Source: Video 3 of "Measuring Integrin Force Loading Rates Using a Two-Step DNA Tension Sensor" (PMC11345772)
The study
The authors seed live NIH-3T3 mouse fibroblasts on glass sparsely coated with DNA tension probes presenting an integrin ligand (cyclic RGD), and use single-molecule fluorescence to follow forces on individual probes. A hairpin in the probe opens above 4.7 pN (donor dye turns on); the probe shears above 47 pN.

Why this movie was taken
It maps events in one cell (cell #1) where a probe opened and then closed again without shearing. The greyscale image is reflection interference contrast microscopy (RICM) of the cell on the surface; the probe fluorescence itself is not shown. Circles are positions of events detected by automated analysis; black circles appear to be earlier events kept on screen (as in the paper's shearing maps). Printed labels give frame number and running event count; axes appear to be pixels. Black borders are outside the image. Imaging began about 25 min after seeding, at 0.1 Hz (one image per 10 s), for about 100 min. No scale bar.

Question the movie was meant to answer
Where, relative to the cell, and when do probes open and close again?

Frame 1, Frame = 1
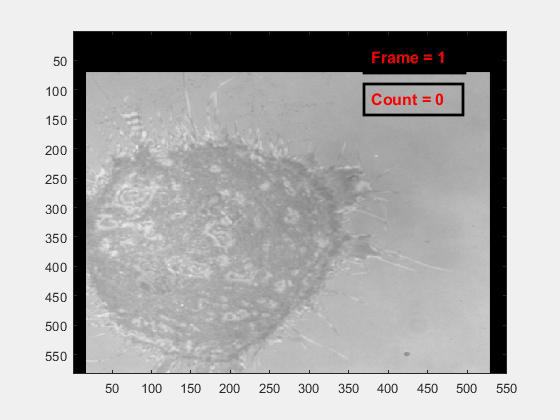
This fibroblast has already spread on the ligand-coated glass and holds its underside close to it, about 25 minutes after seeding. RICM reads membrane-to-glass distance through interference, so the broad, darker footprint means close apposition; the paler patches and nested rings inside it are probably places where the membrane arches away. The cell has a rounded outline without one dominant front, suggesting it has not yet polarised. Its edge bears many fine, hair-like processes, filopodia or retraction fibres that one frame cannot tell apart, and two small, closely apposed protrusions extend on the side facing open glass.

In adhering fibroblasts generally, integrins bind RGD outside the cell and couple through talin and vinculin to actin inside. Retrograde actin flow and myosin II contraction then pull on the bond. Here a pull above 4.7 pN opens a probe's hairpin, and one above 47 pN shears it. A probe that opens and closes intact has lost its load first, either because the integrin released its ligand or the actin linkage slipped or relaxed. RICM shows contact, not force, and the probes are sparse, so events sample only some of the integrins. The count is zero: no open-and-close event has yet been registered.

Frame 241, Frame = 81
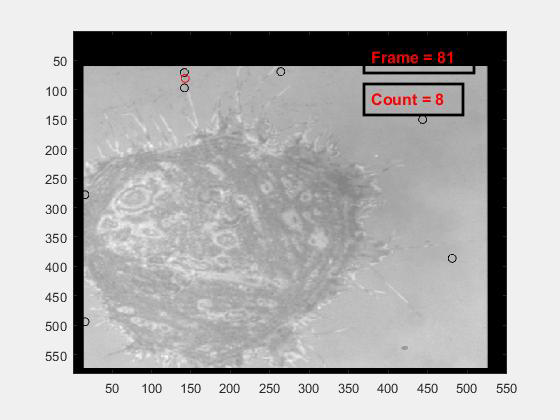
The fibroblast is still spreading, mainly toward the open glass: over roughly 13 minutes its footprint within the field grows by about 15%. Glass marks stay fixed while the cell moves past them, so the advance is real. The margin fills in around the bases of the two protrusions noted earlier, which now jut out less but remain distinct. Actin polymerisation probably drives this. Fine streaks now parallel the smoother upper margin, suggesting that contractile actin arcs or bundles are forming. Nested rings widen beneath part of the cell, consistent with membrane there lifting or changing its tilt, while the periphery stays close to the glass.

Eight open-and-close events have accumulated gradually, none clearly beneath the main footprint. Three lie at or just beyond the visible tip of a long, thin process, where transient integrin pulling is possible but contact is not shown. Two on bare glass have no clear cellular contact, and three at the image border are hard to interpret. Dye blinking or other background may explain several. The companion shearing map of this cell already holds four shears, at or just outside the margin, so some edge integrins probably pull hard while reversible events are still rare.

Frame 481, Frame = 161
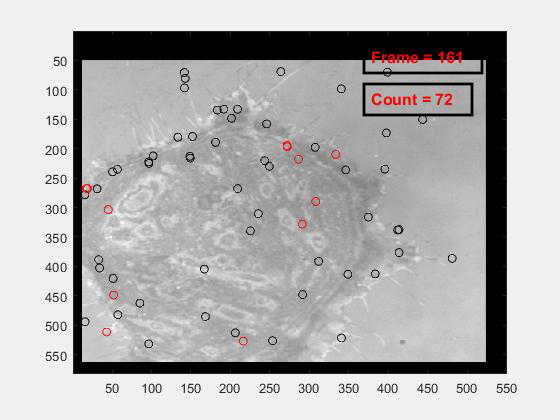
The fibroblast now appears to be loading and unloading integrin bonds far more often: the count rises from 8 to 72 in about 13 minutes, slowly at first, then with 23 events in the last 14 frames alone. Nearly nine in ten of the new events that can be located lie beneath the footprint or along its margin, including a row at the upper edge, so cellular pulling is now the likelier source for most. A few remain on bare glass. One spot in the gap between the two corners facing open glass gains two overlapping events at once, so some counts may be duplicates of one molecule.

The cell meanwhile becomes more angular, pushing out an upper apex and two darker, closely apposed corners toward open glass. Actomyosin tension between adhesive corners probably shapes this. The footprint grows by less than a tenth, too little to explain the rise, so integrin–actin engagement probably increased. Closure means tension fell before shearing; ligand release and clutch slippage remain indistinguishable. Interior events, over a quarter of the total, show this turnover is not confined to the edge.

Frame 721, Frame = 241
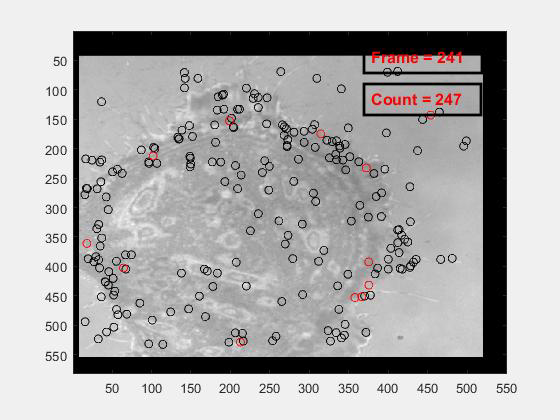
The fibroblast keeps turning over integrin loads at a now fairly steady pace, and most densely near its edge. The count climbs from 72 to 247 in about 13 minutes, roughly two events per frame, so the earlier acceleration has largely levelled off. Events now trace the margin: the upper flank, the corner facing open glass, the lower flank facing it and the flank away from it. About a quarter of located events still lie well inside, a similar share to before, but spread over so much more area that their density is only about a quarter of that at the margin. Bare glass gains only a few, supporting a cellular source for most.

Meanwhile the upper apex broadens and the lower flank facing open glass advances, rounding the previously angular outline, while the lower corner facing open glass passes its furthest reach and starts to draw back. In spreading fibroblasts, new adhesions form in the zone of fast retrograde actin flow at the edge (PMC2535565), so bonds there probably form, bear load and fail repeatedly. Loss of central probes to shearing is an unlikely reason for the sparser centre: the companion shearing map shows only 17 shears by now, nearly all at the periphery.

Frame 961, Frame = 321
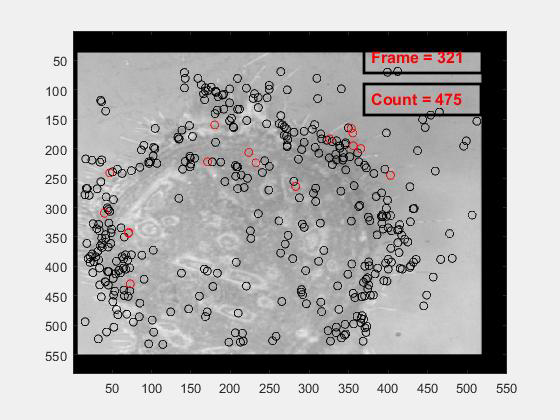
The fibroblast turns from spreading to withdrawal while it loads and unloads integrin bonds at its fastest: the count rises from 247 to 475 in about 13 minutes, nearly three events per frame, with short bursts near four. Events still ring the margin, packed along the flank away from open glass, the upper shoulder and corner facing it, and the lower flank, while the centre stays sparse.

The footprint is largest near mid-interval and then loses roughly a seventh of its area. The lower flank away from open glass goes early in the interval, then the flank above it pulls inward and leaves dense fibres, and the corner facing open glass draws back. The upper apex follows: events cluster there first and thin out by mid-interval, a bright fold then appears at its tip, and its dark contact zone fades over several minutes, leaving fine fibres beyond a margin that lies farther back. This suggests a lamella that ruffled, lifted and withdrew, probably because its bonds failed under actomyosin pull. Several of the latest events lie behind the margin, as expected if traction follows the retreating edge. Streaks along the upper flanks sharpen, consistent with actin bundles there, although RICM cannot identify actin.

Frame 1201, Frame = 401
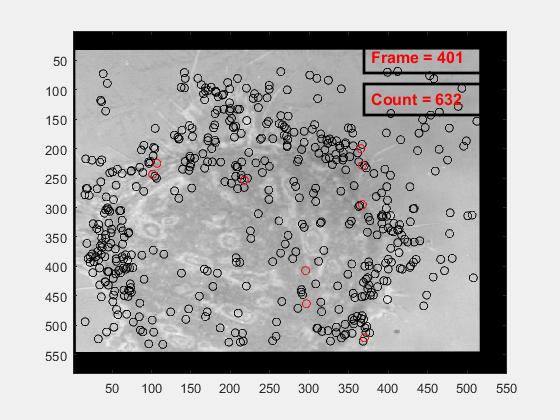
The fibroblast finishes withdrawing its upper edge and cycles integrin loads more slowly: the count rises from 475 to 632 in about 13 minutes, roughly two events per frame against nearly three before. The pace drops to about 1.5 per frame a few minutes in, then fluctuates near two. Along the upper side the retreat noted earlier is nearly complete within the first few minutes, leaving thin fibres, probably retraction fibres, outside a smoother, streaked arc. The flank away from open glass keeps edging inward more slowly. Many older events now lie stranded beyond these margins, marking where the cell used to pull.

New events appear at or inside the receding margin, with a few among the fibres, so unloading follows the edge inward. Contractile bundles probably draw the margin back as weakly anchored bonds let go. A smaller contact area, slower actin flow or fewer intact probes could each reduce the count; because event density at the margin also falls, lost area alone is not enough. Bare glass gains about twice as many events as before, roughly one in eight, so a background of blinking or false detection still contributes. One interior site flashes twice, consistent with reopening or blinking.

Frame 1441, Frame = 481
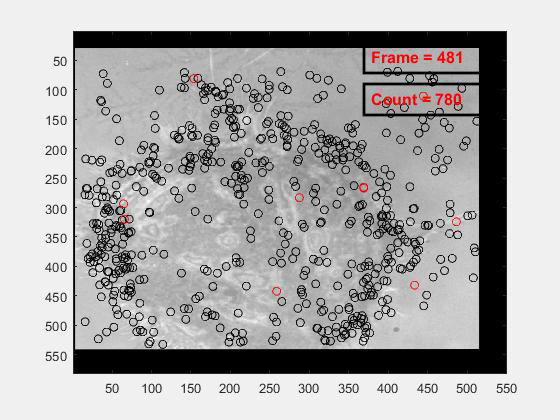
The fibroblast's integrin turnover seems steady in the total, with 148 further events in about 13 minutes (632 to 780) and a pace just under two per frame, but its cellular part is falling. Events at or inside the margin drop by about a fifth from the previous interval, while bare glass supplies nearly one event in five, and about half of the latest. A few of these lie near thin processes, but blinking or false detection probably explains most. Fewer intact probes or weaker actomyosin pulling could underlie the decline.

The upper margin no longer clearly withdraws, but the lower flank away from open glass does, leaving a fringe of fibres and about a tenth less footprint. On the opposite side the cell pushes a small pointed corner toward open glass, ending in a long process, so retreat and protrusion run together. New events gather along the flank away from open glass, many on the inner side of the older band, and on the margin facing open glass. Bonds there are probably still loaded by actin flow and then released. Streaks along the upper shoulder and one across the interior stand out more, consistent with tensed bundles or membrane folds. The nested rings stay in place, and the interior events remain few.

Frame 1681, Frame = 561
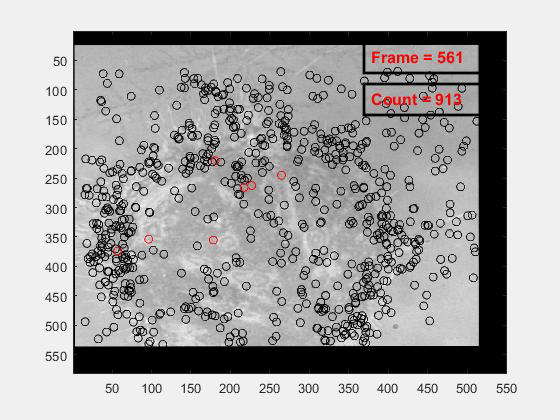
The fibroblast keeps much the same adhesive layout while it loads and unloads integrin bonds slightly more slowly: 133 further events in about 13 minutes (780 to 913), roughly 1.7 per frame. The pace starts near 2.4, falls below 1.5 through the middle and partly recovers, so fluctuation overlies any slow loss of usable probes.

Activity moves among sites. Early events include several beneath the lower interior, the inner side of the flank away from open glass and the lower flank facing it. A small group follows at the corner facing open glass, about when the protruding tip there draws back and leaves fibres. Later events return to the flank away from open glass, and the last ones gather around and behind the streaked upper shoulder. Local actomyosin pulling probably engages and releases bonds in patches, although sparse probes could produce such clusters by chance.

Bare glass still contributes nearly one event in five, much as in the previous interval, so background remains a sizeable part of the count. The nested rings and interior streak persist and the footprint shrinks only slightly, suggesting that the overall contact pattern is stable while individual bonds turn over.

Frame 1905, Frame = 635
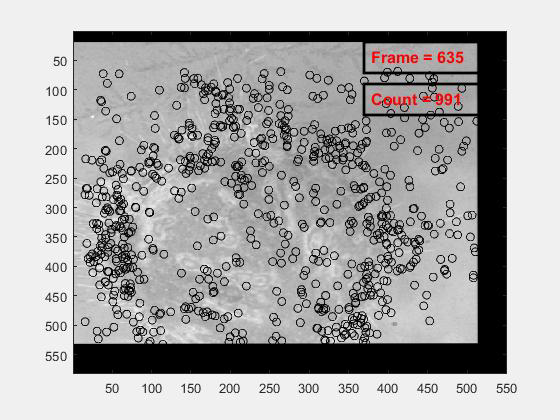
The fibroblast's registered integrin unloading dwindles at the end of the map, while its contact with the glass barely changes. Only 78 events join in about 12 minutes (913 to 991). The pace fluctuates between about one and just over two per frame for the first few minutes, then stays near one or below, with three events in the final 12 frames, and none is highlighted at the end.

The nested rings, interior streak and fibre-fringed edge persist, so detachment is an unlikely cause. Fewer usable probes or weaker actomyosin pulling could contribute. However, a probe counts only once seen to close, so if the recording ends here, those still open would be missed, which probably exaggerates the final drop.

Before the drop, events still appear along the flank away from open glass and the upper shoulder, with a few inside. Nearly a quarter fall on bare glass, some at repeated sites, so the cellular decline is steeper than the total suggests. The accumulated map favours the cell's periphery, where bonds probably load and release most often, although the band also preserves earlier edge positions.

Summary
This fibroblast grips the ligand-coated glass through integrins. As known from other work, actin flow and myosin II load these bonds; a probe that opens above 4.7 pN and closes intact has lost its load before shearing.

Already broadly spread at the start (about 25 minutes after seeding), the cell advanced toward open glass for the first 13 minutes with only 8 events registered. By 27 minutes of imaging it had become angular and the count was 72. Turnover then rose to about two events per frame by 40 minutes, and was fastest at nearly three between 40 and 53 minutes (475 by frame 321). In that same interval the footprint, within the field of view, reached its largest extent (roughly a third above the start) and began to shrink: the flank away from open glass, the corner facing it and then the upper apex withdrew, leaving fibres that are probably retraction fibres. From 53 to 93 minutes the total pace stayed near two events per frame, but events at or inside the margin fell while bare glass supplied a growing share. The footprint kept shrinking until about 80 minutes, returning close to its starting size, and changed little after that. The count slowed further toward 106 minutes, ending at 991, probably partly because probes still open at the end go uncounted.

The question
The movie answers partly. Where: events concentrate in a broad band at and just inside the margin, with a lower density in the interior (frames 161–635, clearest at 321). At the busiest time the margin holds about three times more events per area than the interior and about ten times more than distant bare glass. The images are registered to the glass, so the band also faithfully records former edges. When: events are rare until frame 81, increase by frame 161, are most frequent between frames 241 and 321, and then continue more slowly. The background share grows from about one in twenty then to about one in five later. The map does not show probe fluorescence, how long each probe stayed open, or whether a circle marks opening or closing; circles stay highlighted for about a minute regardless. Bleaching or blinking of an opened probe could mimic closing, and some overlapping circles may be duplicates. It omits shearing and unopened probes, so density is not the probability of closing. It covers one cell.

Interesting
First, the cell had broad contact well before events became frequent. The companion shearing map of this cell holds only 4 shears by frame 81 and 40 in all, so early openings were not simply lost to shearing. Shears also come fastest between frames 241 and 321, which points to a general rise and fall in pulling. The integrin–actin clutch may need time to mature. The delay is clear; the cause is uncertain. Map all openings alongside labelled talin, and inhibit myosin II.

Second, events clustered at the upper apex and thinned out before it ruffled and withdrew. Repeated bond failure may precede local retraction, or a busy protrusion may simply produce both. Confidence is moderate for the sequence and low for causation. Test event rates against edge velocity across many cells, with actin imaged, and compare after blocking Arp2/3 or myosin.

Third, some sites registered events repeatedly, up to four times beneath the cell and also on bare glass. Beneath the cell this could mean one probe reloaded by integrin; on glass, blinking or false detection is likelier. Confidence in reloading is low. Compare repeat intervals with cell-free surfaces, non-RGD probes and permanently open hairpins.

